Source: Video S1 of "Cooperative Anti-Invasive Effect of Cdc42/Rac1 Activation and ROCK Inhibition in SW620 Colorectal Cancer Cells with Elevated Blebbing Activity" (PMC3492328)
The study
The authors compare human colon cell lines for their ability to invade Matrigel and for the activity of RhoA, Rac1, Cdc42 and the kinase ROCK. They also film three of the cancer lines (HCT116, SW480, SW620), untreated or treated with PDGF plus the ROCK inhibitor Y27632.

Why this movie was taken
It is the untreated control for HCT116, a colon carcinoma line; a separate movie shows the same line after 24 hours of treatment. It is a single panel of live cells in differential interference contrast (DIC) on an inverted microscope at 37°C with CO2. There is no fluorescent marker; the grey relief comes from the optics. The caption says one picture every 3 s for 20 min, but the file has 101 frames, so it may cover only about 5 min or be subsampled to about 12 s per frame; this is unsure. No clock or scale bar is visible in the first and last frames.

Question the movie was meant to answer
What shape do untreated HCT116 cells have, and how do their edges and their contacts with neighbouring cells behave over time?

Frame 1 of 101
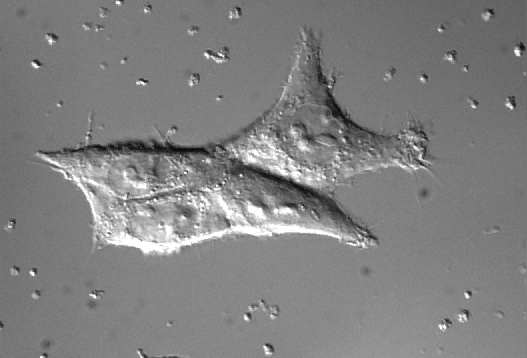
These HCT116 colon carcinoma cells sit as a small, cohesive island of about four cells, one per nucleus, with ridges or steps where neighbours visibly meet. In epithelial cells generally, cadherin junctions coupled to cortical actin hold such seams. At free edges, Rac1 drives branched actin into lamellipodia and ruffles, Cdc42 promotes filopodia, and RhoA acting through ROCK activates myosin II, which tenses the cortex and pulls on adhesions. This untreated movie shows how those activities balance before PDGF and ROCK inhibition shift them; DIC reveals shape and surface relief, not the GTPases themselves.

The island looks tense and spread, without a shared front. Its outer margins bow inward between pointed, apparently anchored corners, as expected when contractile actin pulls between adhesions. The three lower cells lie tightly apposed: a thin ridge marks the seam between the two left cells, but the border between the upper left and lower right cells is not resolved. The upper cell meets the lower right cell along a steep step and extends two arms away from the group. One arm ends in a ruffled, spiky tip and the other in a frayed one, probably filopodia mixed with retraction fibres; one frame cannot say which are growing. Large nuclei with prominent nucleoli and granule-rich cytoplasm suggest interphase cells, with no rounded mitotic cell in the island.

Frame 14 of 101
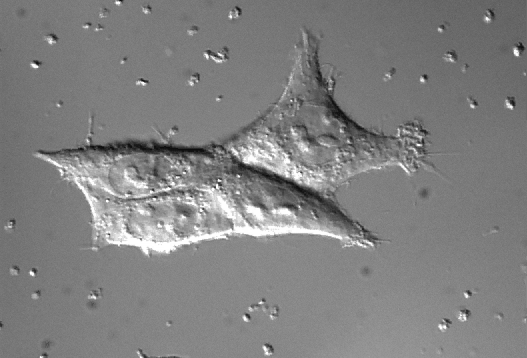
The island spends this interval remodelling actin at its tips while its overall shape and cell contacts hold. The upper cell's ruffled arm is the most active site: its upright spikes give way to a compact crown of membrane folds, yet the arm does not advance. Rac-driven branched actin is probably pushing up membrane that fails to stick to the substrate and folds back; in fibroblasts confined to adhesive squares, corner protrusions likewise rose and folded over the cell, probably because the surround was non-adhesive (PMC3237434).

Straight fibres already stood ahead of this tip at the start, and several more come and go. The lowest keeps its direction throughout, as if anchored. Those above it appear at changing angles, and by the end a single long one there still swings from frame to frame, so its far end is probably free; that favours filopodia over taut retraction fibres. Finer fibres also appear along the concave left margin and shift position, the lower left corner replaces a downward fibre with one pointing sideways, and the lower right cell's tip raises a forward one.

The inward-bowed margins and the seams barely move, consistent with steady cortical tension and stable adhesion on both sides of each contact. Granules shift within the cytoplasm near the junctions, probably by organelle transport and local jostling, without the cells themselves rearranging.

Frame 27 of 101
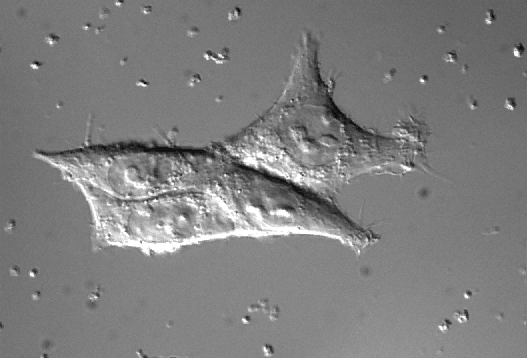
The upper cell keeps cycling actin through its ruffled arm, and a little of that activity now goes into spreading sideways. The crown of folds first rounds up into a tight cap, then opens into a loose, spiky fringe, as expected when ruffles fold back and disassemble while new bundles form. The arm's tip still gains no ground, but its underside bulges slightly beside the crown behind a thin, crisp edge, probably a small lamellipodium that has found adhesion there.

Fine fibres turn over at different rates. Of the two long fibres ahead of this arm, the upper, swinging one fades away, while the lower one keeps its direction and stays, as expected if only the lower is anchored to the substrate. The lower right cell loses its forward fibre and raises new spikes to the sides; this growth favours filopodia over passive retraction fibres at that tip.

The seam between the two left cells keeps its course, although the relief along its left part strengthens, so nothing suggests a change in junctional tension. No contact opens.

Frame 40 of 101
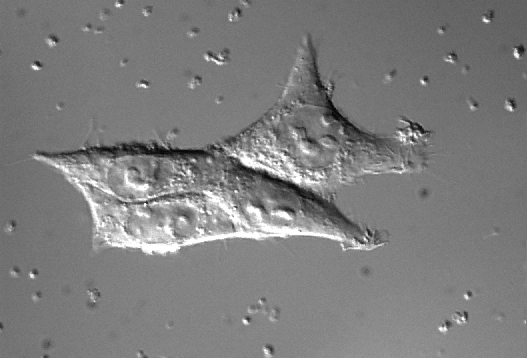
The island now turns some of its edge activity into spreading at the lower right cell, whose pointed tip widens into a small flat fan. Its downward spike and tall upper fibre give way to a thin sheet with a crisp lower edge that advances slightly forward, while spikes and folds remain on top. Branched actin is probably pushing membrane that now finds adhesion, as suggested earlier for the upper cell's underside.

In the upper cell's ruffled arm, the spiky fringe gathers again into a compact cluster of folds at one corner. Below it, the small bulge flattens into a broader, blunt end fringed with short fibres, so ruffling and spreading coexist within one arm. The other arm narrows from a frayed end to a point, suggesting slight retraction under cortical tension.

A fine fibre appears at the far left corner, but the seams hold and the bowed margins barely shift: local protrusion still does not pull the cells apart.

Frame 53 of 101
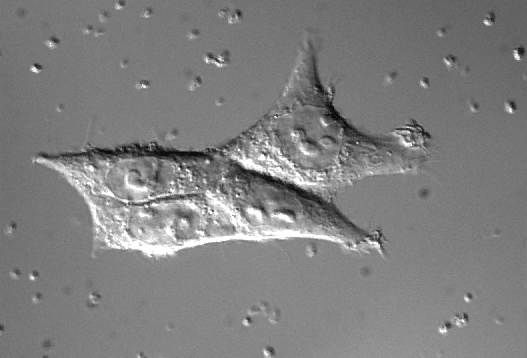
The lower right cell fails to turn its new sheet into lasting advance. The fan's tip curls into an upright loop that draws back toward the cell, and late in the interval the front gathers into a compact tuft of folds with one downward spike. Retrograde actin flow and cortical tension probably pull the unattached front back. A low part of the sheet still lies beneath the tuft, its edge losing sharpness as the focus climbs off the substrate, so how much of the fan has lost adhesion is unclear.

The upper cell goes through a similar cycle, its open cluster of folds closing into a rounded cap while the arm gains no length. The blunt end below it still bears fine fibres; its softening is at least partly this loss of focus. At the tip of the other arm a faint arc of membrane begins to bulge just beyond the end in the last frames, so the arm that had seemed to draw back is starting to protrude.

The fibre at the far left corner persists at first and is then lost or out of focus. The seams stay closed and the bowed margins hold, so protrusion and collapse remain confined to the tips.

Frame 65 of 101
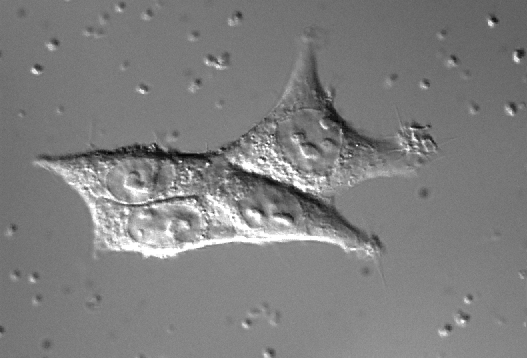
The upper cell opens a second protrusive site: the arm that had been drawing back swells a thin, faint sheet well beyond its tip in the first part of the interval, by roughly a quarter of a nuclear width, and then folds it back into a small rounded ruffle. The sheet's rim visibly advances before it folds, so this is real protrusion and not only a change in focus; membrane that found no adhesion would fold back in this way.

The lower right cell turns toward thin actin bundles. The tuft left by its fan shrinks to a small knob, while its downward spike lengthens into a long, straight fibre. Because it can be followed as it grows past the cell's recent edge, it is a filopodium rather than a retraction fibre. Another long spike rises beside this tip and is gone by the end.

The ruffled arm's rounded cap reopens into loose folds with long spikes radiating upward and forward, repeating its earlier cycle with very little gain in length. Its blunt end looks smoother, but the focus is leaving the substrate, so basal sheets and fine fibres can no longer be followed well there.

Seams and bowed margins hold. Filopodia may probe the substrate, but whatever adhesions they form have not yet pulled either cell forward.

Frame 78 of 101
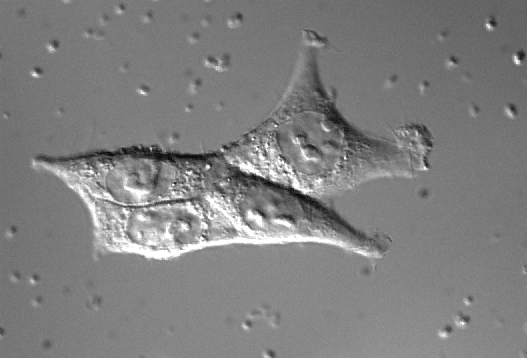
The island swings back from thin fibres to sheets and folds, now at all three active ends. The lower right cell quickly loses its long fibre, leaving a rounded knob, then from about midway pushes out a thin, curled sheet just beyond it, with a fresh downward spike below. Such rapid loss fits a filopodium that never anchored firmly, and the sheet suggests branched actin assembly restarting at the same site.

In the upper cell's ruffled arm, the loose, spiky folds fill into a broad cap whose front extends down across the blunt end. The new front gains no length and sharpens while debris on the substrate stays blurred, so it is probably raised ruffle rather than sheet spreading on the substrate. The other arm builds its small fold into a wide, distinct ruffle: a fold moves from the tip toward the cell body and a new one rises behind it. That repeated renewal shows active protrusion there, although better focus on raised membrane makes it look sharper.

The far left tip looks blunter. The diagonal seam between the lower cells shows more clearly as focus moves up through the cells, with no contact opening, and the bowed margins hold.

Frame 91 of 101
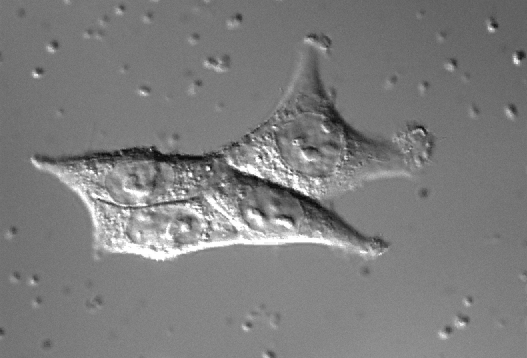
The island folds most of its raised membrane back again, so this round of protrusion also ends without advance. In the lower right cell, the curled sheet stands as a sharp loop for more than half the interval, draws in, and is a compact knob by the end; its downward spike swings backward, thins into a long fibre and disappears, while short spikes come and go in front. The loop is in focus while debris on the substrate is not, so it is probably an upright ruffle that never attached, rather than a spread sheet whose adhesions gave way.

In the upper cell's ruffled arm, the wider front does not last: its folds round up into a ring-like rosette, and the end below loses its crisp leading edge and tapers back. The other arm raises a new fold into a broad, slanted ruffle, then gathers it into a compact crest as the folds move toward the cell body. Inward movement of this kind fits retrograde actin flow carrying unattached membrane back.

The seams stay closed and the bowed margins hold, so these cells keep renewing edge actin while remaining an intact island.

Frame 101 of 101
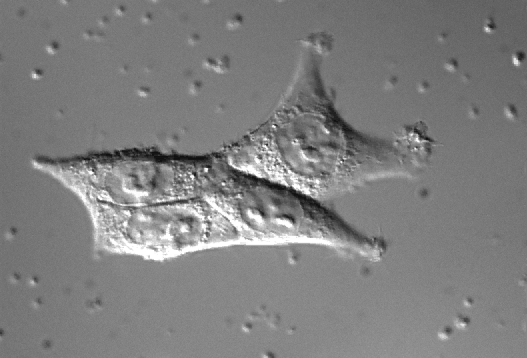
The island ends still rebuilding actin at its three active tips without moving its body. In the upper cell's ruffled arm, the ring-like rosette loosens, sends out spikes, and by the end gathers into a dense knot of folds with fine fibres pointing forward; the tip gains no ground. The other arm keeps its compact crest at first, then raises a broader ruffle with a fine fibre beside it, so the slight draw-back noted earlier was not sustained. The lower right cell re-forms a small curled fold, which ends as a tuft with an upward spike.

Granules remain lined up along one side of the lower left cell's nucleus, with no clear net movement.

Across the movie, these untreated cells stay angular and joined. The bowed margins shift by only a few hundredths of a nuclear width, and no seam opens. Adhesion and cortical tension, probably sustained by RhoA–ROCK–myosin, plausibly hold them, while Rac- and Cdc42-type protrusions remain local. At the tips, folds keep travelling toward the cell body, as expected if retrograde flow returns membrane that has not attached, though DIC cannot test this.

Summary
The HCT116 island is held together by cell contacts and by margins that appear tense between anchored corners, while actin at a few tips repeatedly builds and dismantles folds, sheets and spikes. The file lasts about 5 min at 3 s per frame, or 20 min if subsampled to 12 s; times below give both. By frame 27 (1.3 or 5 min), the upper cell's ruffled arm has been through folds, a cap and a spiky fringe. The lower right cell spreads a small fan near frame 40 (2 or 8 min), whose front has curled back into a tuft by frame 53 (2.6 or 10 min). From about frame 52, the upper cell's other arm pushes out a thin sheet and folds it back, and by frame 78 (3.9 or 15 min) it bears a distinct ruffle. Raised sheets then fold back, and ruffling resumes by frame 101. Tip gains are slight, and the cell bodies keep their arrangement. Focus climbs off the substrate from about frame 30, so later frames show mainly raised membrane. Actomyosin tension and poor attachment of new protrusions probably limit spreading, but DIC cannot show this.

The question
The movie answers the question clearly for this island, but only partly for untreated HCT116 cells in general. The cells are spread and angular, with inward-bowed free margins and pointed or arm-like corners (frames 1 and 101). Their edges are lively at the tips, where ruffles and spikes come and go with little net advance (frames 27, 53, 78 and 101); the long margins keep their outline and bear only small spikes and fine fibres. Visible seams between neighbours stay closed and no cell leaves, although the border between the upper left and lower right cells is not resolved. About four cells over 5 to 20 min cannot reveal slower migration or variation, and neither the treatment effect nor GTPase activity can be judged here.

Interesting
1. Protrusions rebuild and fold back at the same corners, most clearly at the lower right cell (frames 40 to 101). The first is a low fan, while the later loops appear raised above the substrate, so the membrane may never attach rather than lose mature adhesions. The cycling is well supported; its cause is a guess. Imaging paxillin and LifeAct at the basal surface, on substrates of different adhesiveness, would test it.

2. The upper cell's second arm becomes a protruding, ruffling tip from about frame 52 while the first stays active. The cell may support several protrusive sites without choosing a single front. I am confident of the switch, because the new sheet's rim advances and then folds back, although focus changed too. A Rac1 activity sensor, with longer tracking, would show whether the sites compete.

3. Folds at the ruffled arm travel toward the cell body throughout the movie, by roughly a tenth to a fifth of a nuclear width every 25 frames on average, while the tip's position hardly changes. Assembly at the rim may be balanced by retrograde flow that is poorly coupled to the substrate. The inward movement is well supported; the balance is a guess. Speckle imaging of actin with a vinculin marker, before and after blocking myosin, would test it.

